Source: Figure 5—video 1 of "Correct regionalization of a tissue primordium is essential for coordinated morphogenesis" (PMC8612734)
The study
The salivary gland tubes form from a flat, roughly circular patch of epithelium, the placode, whose cells move inside through an invagination pit. The authors use live imaging, cell tracking and mutants to ask how cell behaviours in the placode are organised in space and time.

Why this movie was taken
To follow the protein level of the transcription factor Huckebein (Hkb) in a living embryo alongside cell outlines. Genotype UbiRFP, Venus-Hkb; no mutation or treatment is stated. Green is Venus-Hkb, the endogenous protein tagged by CRISPR/Cas9; the paper measures it as nuclear fluorescence. Magenta is Ubi-RFP-CAAX, marking cell membranes. Single merged confocal panel; the paper orients its confocal figure panels with anterior left and dorsal up. The printed clock runs from -63:00 to 49:00 (min:s); zero is the frame just before the first sign of invagination. Scale bar 20 µm. The placode is not outlined or labelled in the two frames seen.

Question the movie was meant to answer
Where and when is Hkb protein present in the tissue, and does its distribution or level change over time?

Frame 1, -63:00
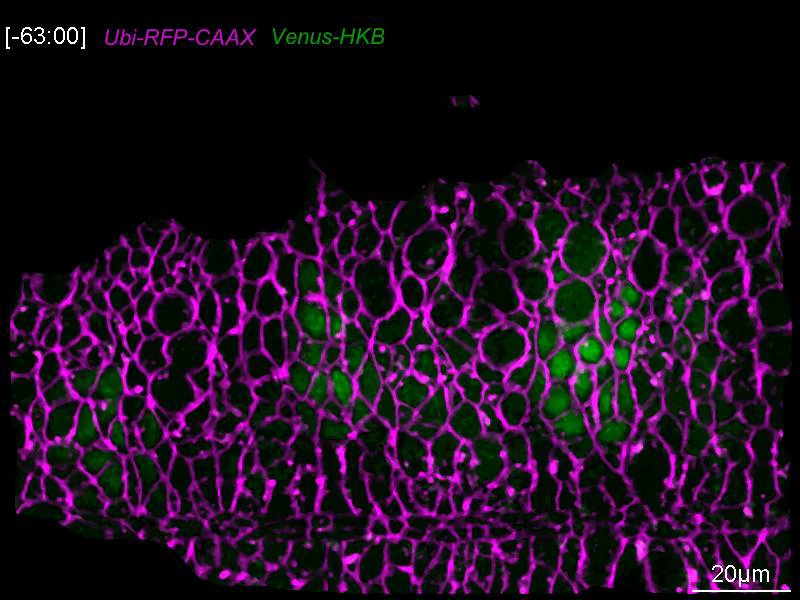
The ventral ectoderm of this embryo is an epithelial sheet from which the salivary glands arise. On each side of the ventral midline, a placode of polarised cells stays flat until cells constrict their apices and move inside through a pit, lengthening into a tube as more cells follow. Huckebein, a zinc-finger transcription factor, is known from earlier work to be needed for normal gland invagination and shape. Because Venus tags the endogenous protein, its nuclear signal reports Hkb level, while RFP-CAAX outlines the cells, so the movie can test whether Hkb marks the pit site beforehand and how its pattern then changes.

About an hour before invagination, the sheet has no pit, yet Hkb is already patterned. It is strongest in a posterior cluster of roughly 15–20 cells lateral to the midline, weaker in two more anterior groups, and low between them. This spacing suggests segmental expression, so Hkb alone does not identify the placode, and which group will invaginate is still open. Levels also differ between neighbours. Many large round cells are probably in mitosis; in those within the posterior cluster, faint, even Venus fits Hkb dispersing after nuclear envelope breakdown, rather than lower expression.

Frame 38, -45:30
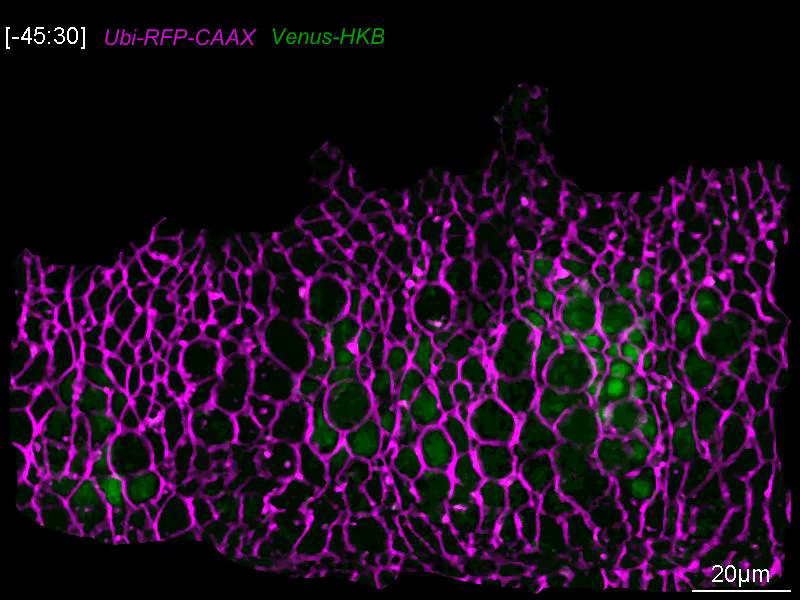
The ectoderm is still dividing rather than invaginating, and Hkb persists in the posterior cluster without a clear overall rise. Different cells there are large and round at successive moments over 17 minutes, which fits an asynchronous wave of mitosis. The rounded cells again hold faint, even Venus, while small neighbours keep compact, bright nuclei. This strengthens the idea that Hkb disperses during division, though the small bright cells could be new daughters reimporting it or interphase neighbours squeezed between rounded cells.

The anterior pattern, by contrast, is being rearranged. The middle of the three groups has lost about 40% of its nuclear Venus, while cells just behind it, faint at the start, have brightened by about a third and now match it. A new Hkb group is therefore emerging between the old middle group and the posterior cluster. Mitotic dispersal may contribute to the old group's fading, but the two neighbouring groups change in opposite directions, so bleaching alone cannot explain it.

The strongest Hkb sits in a few small cells toward the posterior cluster's posterior side, and cells behind the cluster are faintly labelled. No focus of constricted apices or pit is visible; the small outlines probably reflect division and crowding.

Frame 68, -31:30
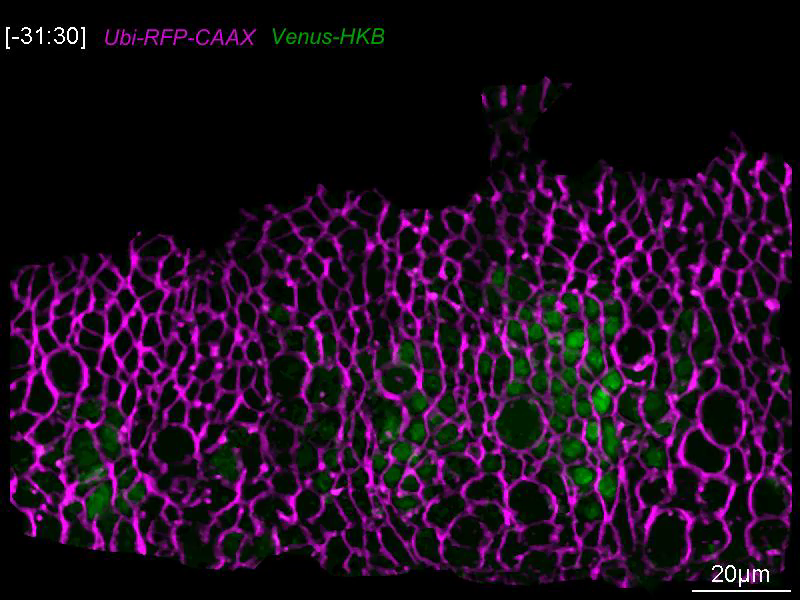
The posterior Hkb cluster has largely finished its round of division, and its pattern is now easier to read. The large rounded cells that filled it have mostly given way to small, tightly packed cells with distinct Venus-filled nuclei, leaving one conspicuous faint, rounded cell at its anterior-ventral side. This favours Hkb being retained through mitosis and reimported by daughters, so any gain in Hkb-positive nuclei probably reflects division more than new expression.

The old middle group has meanwhile become the weaker of the two anterior neighbours. Its Venus is down to about a third of its starting level, while the newer group nearer the posterior cluster has gone on brightening and consists of small cells with distinct nuclei. Because the old group stays dim even where its cells are no longer rounded, Hkb is probably being shut off there while it is switched on, or becomes concentrated in daughters, closer to the main cluster.

Hkb remains highest in a dorsoventral band along the posterior cluster's posterior edge and generally lower in cells anterior to it. This bias outlasts the divisions, making mitotic dilution alone a weaker explanation. Several cells along this edge are narrow and dorsoventrally elongated, perhaps squeezed by neighbours or aligned at a tissue boundary. No apices converge on a pit.

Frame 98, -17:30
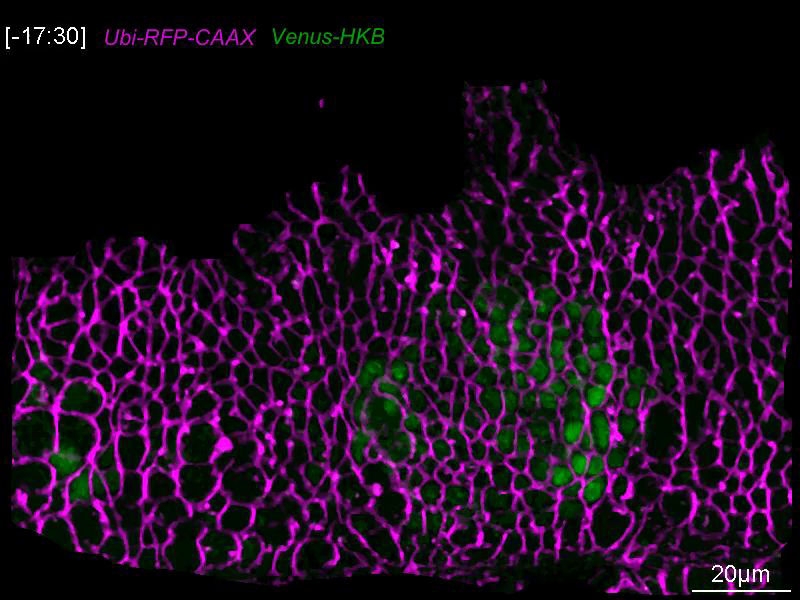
The posterior Hkb cluster now looks largely post-mitotic, while cells of the newer group just anterior to it are still dividing. In that newer group, cells round up around -24 to -17 minutes and their Venus becomes faint and diffuse. The group's signal dips and then recovers in step with this, so its fluctuation fits the dispersal inferred earlier for mitosis. The old middle group follows a different course: its Hkb fades almost to background and does not come back, which fits expression ending there rather than a cell-cycle effect.

Hkb therefore now occupies two neighbouring groups at either side of a patch of weakly positive cells, a more compact field than the widely spaced groups at the start. It stays highest along the posterior edge of the posterior cluster and falls off anteriorly. This bias persists without much local division to explain it, so regional differences in synthesis or stability are more likely. Within that edge, the brightest nuclei lie in its more ventral part, through either changing levels or cell rearrangement.

The small, partly elongated cells do not yet converge on a focus, so with about 17 minutes left Hkb is patterned before any visible pit, but its peak does not by itself identify the pit site.

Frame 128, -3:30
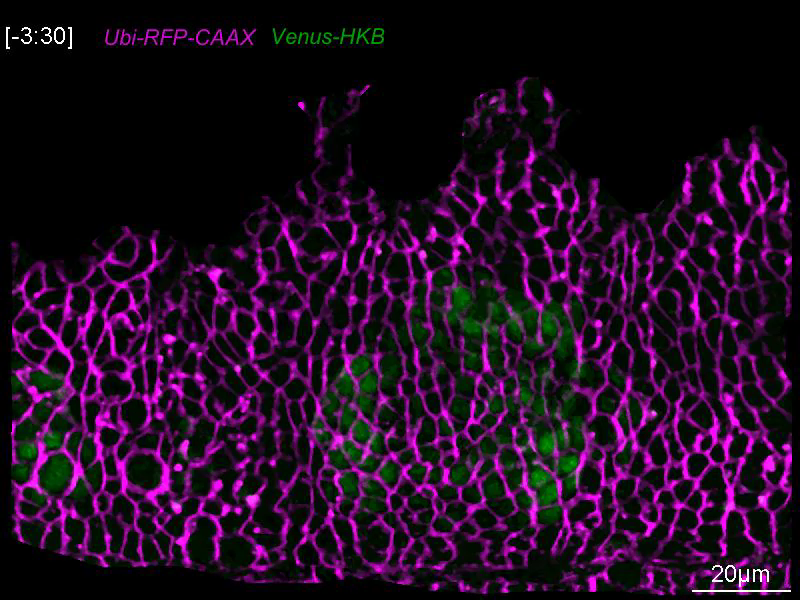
The Hkb domain is shifting from a posterior-biased cluster toward a patchy arc, while the sheet still shows no pit. In the newer group just anterior to the main cluster, the rounded cell with diffuse Venus gives way to small cells with distinct nuclei, again fitting reimport by daughters after mitosis. The group is now nearly as bright as much of the posterior cluster. The anteriormost group still contains rounded, evenly labelled cells.

In the main cluster, Hkb stays strong at the posterior-ventral end and becomes more prominent dorsally, while the stretch between and the cells in the middle of the field dim. The simple fall from posterior to anterior is therefore giving way to a brighter rim around a weaker interior. Lower synthesis plus rapid turnover could cause this dimming, but nuclei moving out of the optical plane could too.

Weakly labelled, narrow cells link the two groups, which may belong to one placode. In earlier work the pit forms at the dorsal-posterior edge [PMC6089598], making the dorsal Hkb-positive region a candidate, but no apices clearly converge there yet.

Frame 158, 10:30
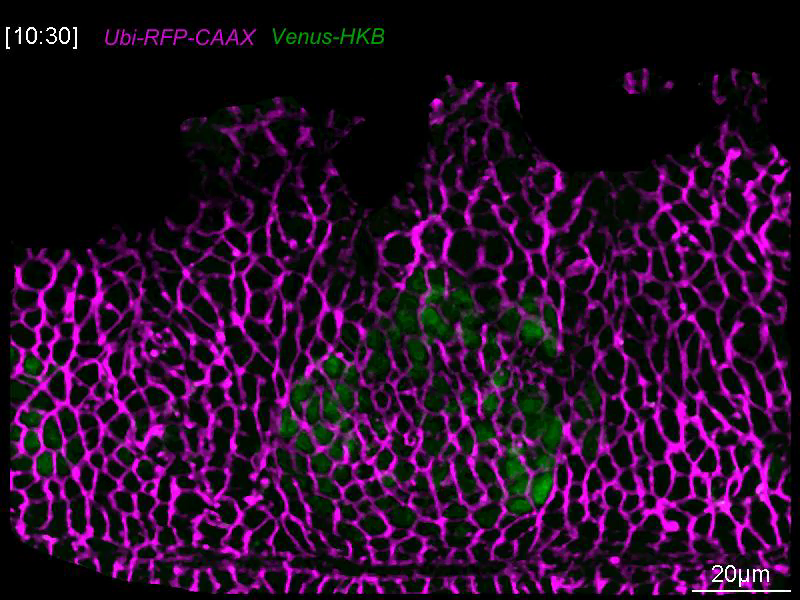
The sheet is passing from flat placode to early invagination. In the dorsal-posterior part of the main Hkb domain, apices are now a tangle of very small, irregular outlines, as expected if the cells are constricting there. This is probably the incipient pit, which fits the clock having passed zero, although no open hole is visible.

The focus lies between the strong posterior-ventral nuclei and the dorsal ones, in the stretch that had dimmed, so it is slightly ventral to the dorsal peak I proposed. Between 0 and 7 minutes Venus-filled nuclei were again distinct in this stretch and the interior as a whole partly recovered, so some of the earlier dimming was temporary and probably reflected nuclei changing depth. By now the interior is weakening once more. Hkb-positive nuclei also extend along the dorsal side toward the anterior group, strengthening the one-placode reading.

In the anteriormost group, the rounded cell with diffuse Venus gives way to small cells with distinct nuclei, again consistent with reimport. Hkb-poor cells just dorsal to the domain now round up, probably dividing, while cells within it largely do not.

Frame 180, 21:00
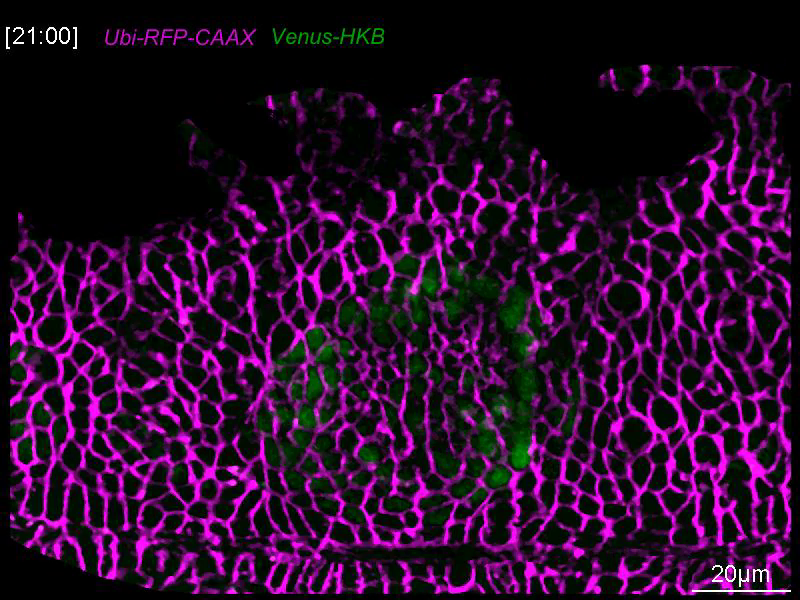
The placode is invaginating, and Hkb-positive nuclei now form a nearly complete ring around the constricting cells. Since the last note, tiny, crowded apices have spread anteriorly from the dorsal-posterior focus, so more cells are probably being recruited into constriction, although no open pit is resolved. Hkb nuclei that were separate posterior-ventral and dorsal patches now join along a sharp posterior edge, continue over the dorsal side and reach the anterior group; the ventral side stays weaker. This makes a single placode the best reading of the two groups.

Venus in the interior has nearly halved in ten minutes while the anterior, dorsal and posterior-ventral parts of the rim hold their level, so bleaching does not explain the weak centre. Nuclei sinking beneath small apices could dim it. In the same study's Fkh-GFP embryo at a comparable time, however, nuclei remain bright across most of the placode and drop out mainly at the pit. Loss of Hkb from constricting cells and their neighbours is therefore the better explanation over most of the centre, with sinking important near the pit. Hkb does not simply mark constricting cells.

The anteriormost group is being carried out at the edge of the imaged field, so its fading says little about expression. Isolated cells posterior to the placode still round up, probably to divide.

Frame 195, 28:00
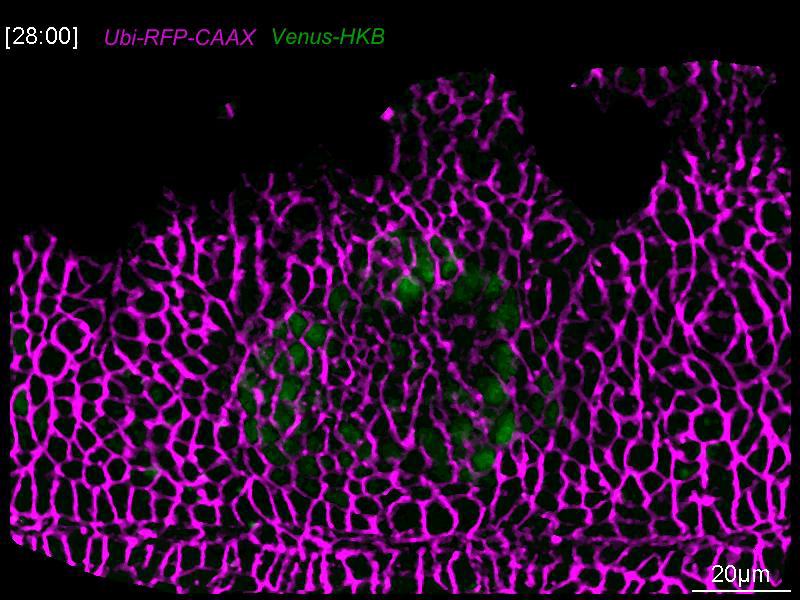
The placode is probably beginning to bend inward at its dorsal-posterior corner, while Hkb stays high in a ring around that site. A membrane-poor patch has appeared among the tiny apices, just inside the posterior arc of Hkb nuclei. It fits a small pit, or apices dipping below the imaged plane. Narrow cells ventral and anterior to it lie stretched toward the patch, as expected if constricting neighbours pull on them, although active elongation or intercalation could look similar.

Hkb remains weak in the crowded centre and clear in the posterior, dorsal and anterior arcs, although the posterior arc is beginning to dim. The dorsal link to the anterior arc has thinned to a few faint nuclei, so the ring is less continuous than at 21 minutes. Local decay of Hkb or nuclei changing depth could both explain this. Persistence of the weak centre beside the likely pit fits Hkb declining as cells commit to invagination; nuclei sinking at the pit itself probably add to it.

Large rounded cells now sit ventral to the placode near the midline, probably dividing, while Hkb-positive cells largely do not round up.

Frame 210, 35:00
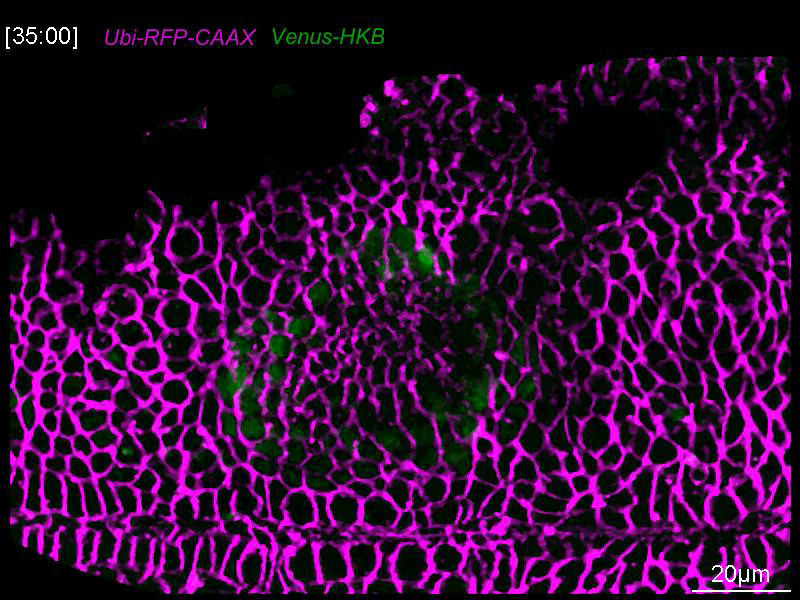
The placode's posterior-dorsal corner is probably sinking further, and Hkb is falling along the posterior side of the ring. The membrane-poor patch has widened posteriorly, and the posterior nuclei, bright at 28 minutes, had already thinned by 31:30 and are now weak and blurred. Over these seven minutes the posterior-ventral stretch loses almost half its Venus while its membrane signal drops only by about a seventh, and the anterior arc keeps its level. Cells tilting or dipping out of the imaged plane probably explain the blur, most of all dorsally, where membrane signal weakens too. Loss of Hkb protein probably adds to the fall ventrally. The ring is uneven rather than broken, since weak nuclei still trace its posterior side. The patch still does not resolve as an open lumen.

Anterior to it, tiny crowded apices now fill more of the placode, so constriction probably continues to spread. Hkb stays strong in a few dorsal cells and in the anterior arc, where the gap between them persists. Narrow, dorsoventrally elongated cells behind the posterior arc keep the weak nuclear Hkb that a faint row there has shown since before invagination. Large rounded cells, probably mitotic, lie anterior to the placode and along its ventral side, but hardly within it.

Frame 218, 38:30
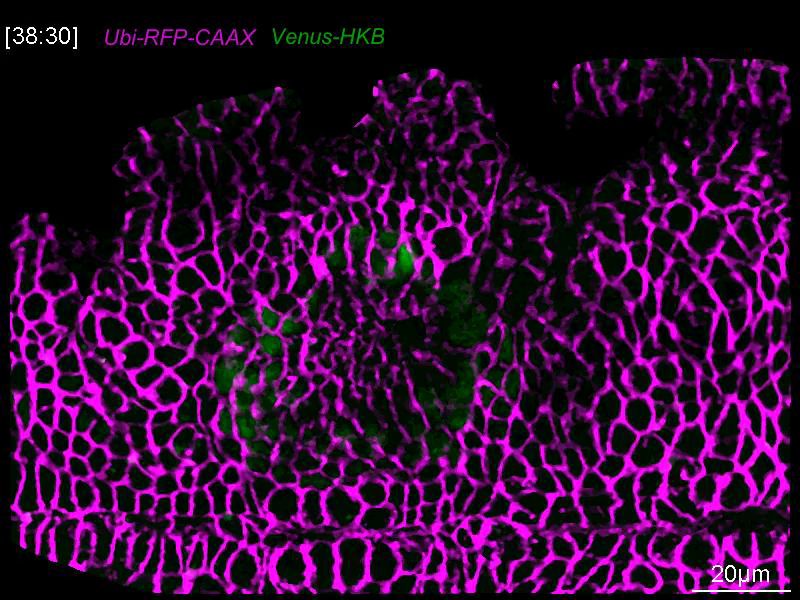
The placode keeps folding inward at its dorsal-posterior corner, and Hkb stays uneven around the ring. Behind the likely pit, a broad, blurred Venus patch is more visible dorsally than at 35 minutes, although it is only about half as strong as that stretch was at 21 minutes. Three and a half minutes is short for new Hkb to be made and its Venus to mature, so this small gain more likely comes from nuclei entering the imaged depth as the tissue tilts. RFP-CAAX is still sparse there, which fits a section passing below the apices. More ventrally, the posterior arc has not recovered and dims slightly further, so a change in depth accounts for part of the dorsal loss but gives no sign that Hkb along the whole posterior side was merely hidden.

A small membrane-free gap sits among the tiny apices, and narrow cells ventral to it remain stretched toward it, consistent with a deepening pit pulling on neighbours. Hkb is now almost undetectable among these crowded cells but clear in the dorsal and anterior arcs, now faintly linked. A large round Hkb-poor cell beside the brightest dorsal nuclei is probably dividing, just outside the placode.

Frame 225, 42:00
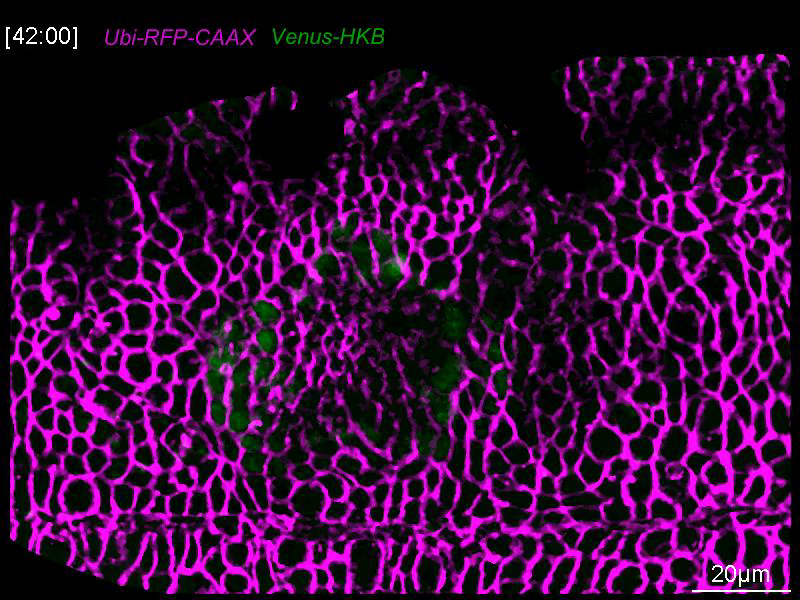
The placode keeps its ring of Hkb around a weak centre, and the ring's posterior arc is now resolved into cells, though it is dimmer. The broad Venus patches of 38:30 have become a dorsoventral row of distinct, rounded nuclei just behind the likely pit. This sharpening within minutes shows that the earlier blur came mainly from nuclei shifting depth. Being back in focus has not restored their brightness: both the dorsal and ventral parts of the arc are weaker than at 38:30, while the anterior arc keeps separate nuclei at an unchanged level. That favours a real decline of Hkb on the posterior side. The dorsal group stays bright, with a gap still between it and the anterior arc.

Inside the ring, the membrane near the dorsal-posterior corner is broken into small fragments, with cells ventral to it still stretched toward that corner. This fits continued apical constriction and sinking, but no clean lumen is resolved.

The large Hkb-poor cell beside the brightest dorsal nuclei has given way to smaller cells, consistent with division. Rounded, probably mitotic cells remain ventral and posterior to the placode, so proliferation continues around the invaginating cells, with little sign of it among them.

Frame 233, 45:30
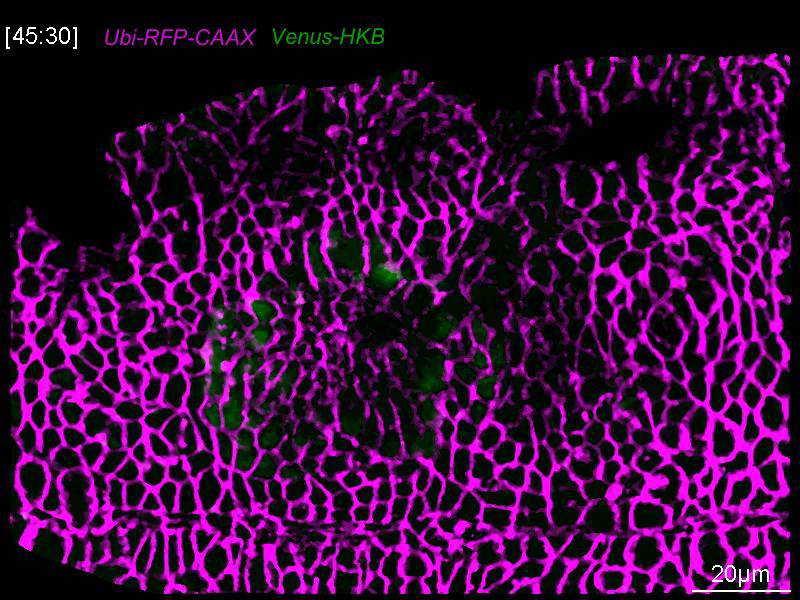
The placode is drawing in around a more clearly defined pit. The fragmented membrane at the dorsal-posterior corner now surrounds a compact membrane-poor gap just ventral to the brightest dorsal nuclei, with narrow cells pointing toward it from the ventral side. Membrane outlines have also returned behind the gap, so a pit is more convincing than apices dipping out of the plane, but its depth is not visible. The posterior and anterior arcs of Hkb nuclei both drift anteriorly by a micrometre or two and keep their separation, so this short interval shows the whole tissue moving rather than the posterior side closing on the pit.

Hkb stays high in the anterior arc and in the brightest dorsal cells, is weaker and still falling along the posterior side, and is nearly absent among the crowded cells, so the weak centre has now lasted over 20 minutes. The side nearest the pit is thus losing Hkb ahead of the anterior side.

Behind the placode, several large rounded cells have been replaced by clusters of small ones, consistent with a group completing mitosis nearly together.

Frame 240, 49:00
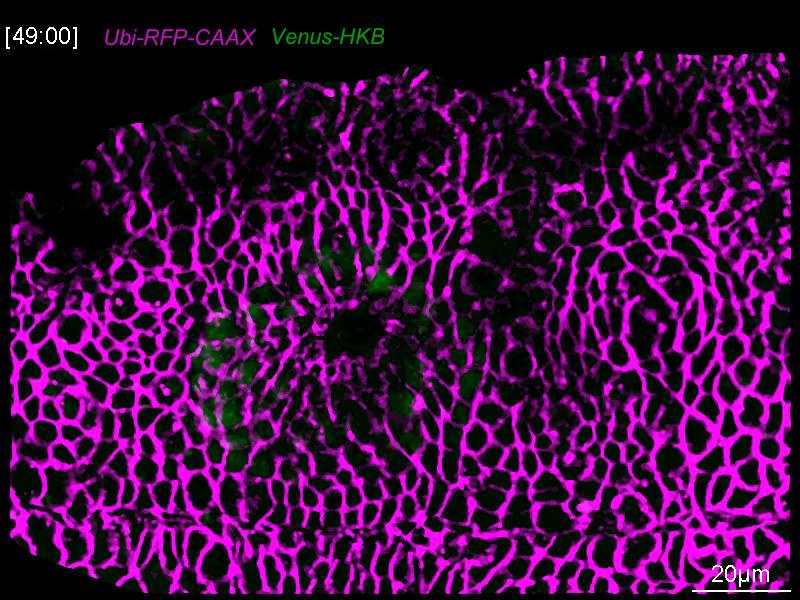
The placode now has a convincing pit, with cells drawn toward it from nearly all sides. The membrane-poor gap at the dorsal-posterior corner has widened to roughly 10 µm and become cleaner, fringed by tiny membrane fragments. Cells dorsal to it are narrow and stretched toward it, matching the spoke-like cells ventrally and anteriorly. This fits constricting apices and an inward-moving pit pulling on neighbours, though its depth and any lumen lie outside this view.

Hkb still surrounds a weak centre, most clearly in the anterior arc, while most posterior and dorsal Venus is dimmer and more blurred. Nuclei tilting inward with the pit margin probably contribute. The posterior arc, however, has dimmed almost steadily for nearly half an hour, to about a quarter of its earlier level in its ventral part, while the anterior arc has barely changed, so falling Hkb is probably the larger part.

Across the movie, Hkb therefore changes from a patchy, posterior-biased domain before invagination to a ring around the cells going in, and then to a ring strongest anteriorly, farthest from the pit. This fits Hkb being transient, declining as cells constrict and invaginate and persisting in those yet to follow. The sections shown cannot exclude some loss from nuclei sinking near the pit.

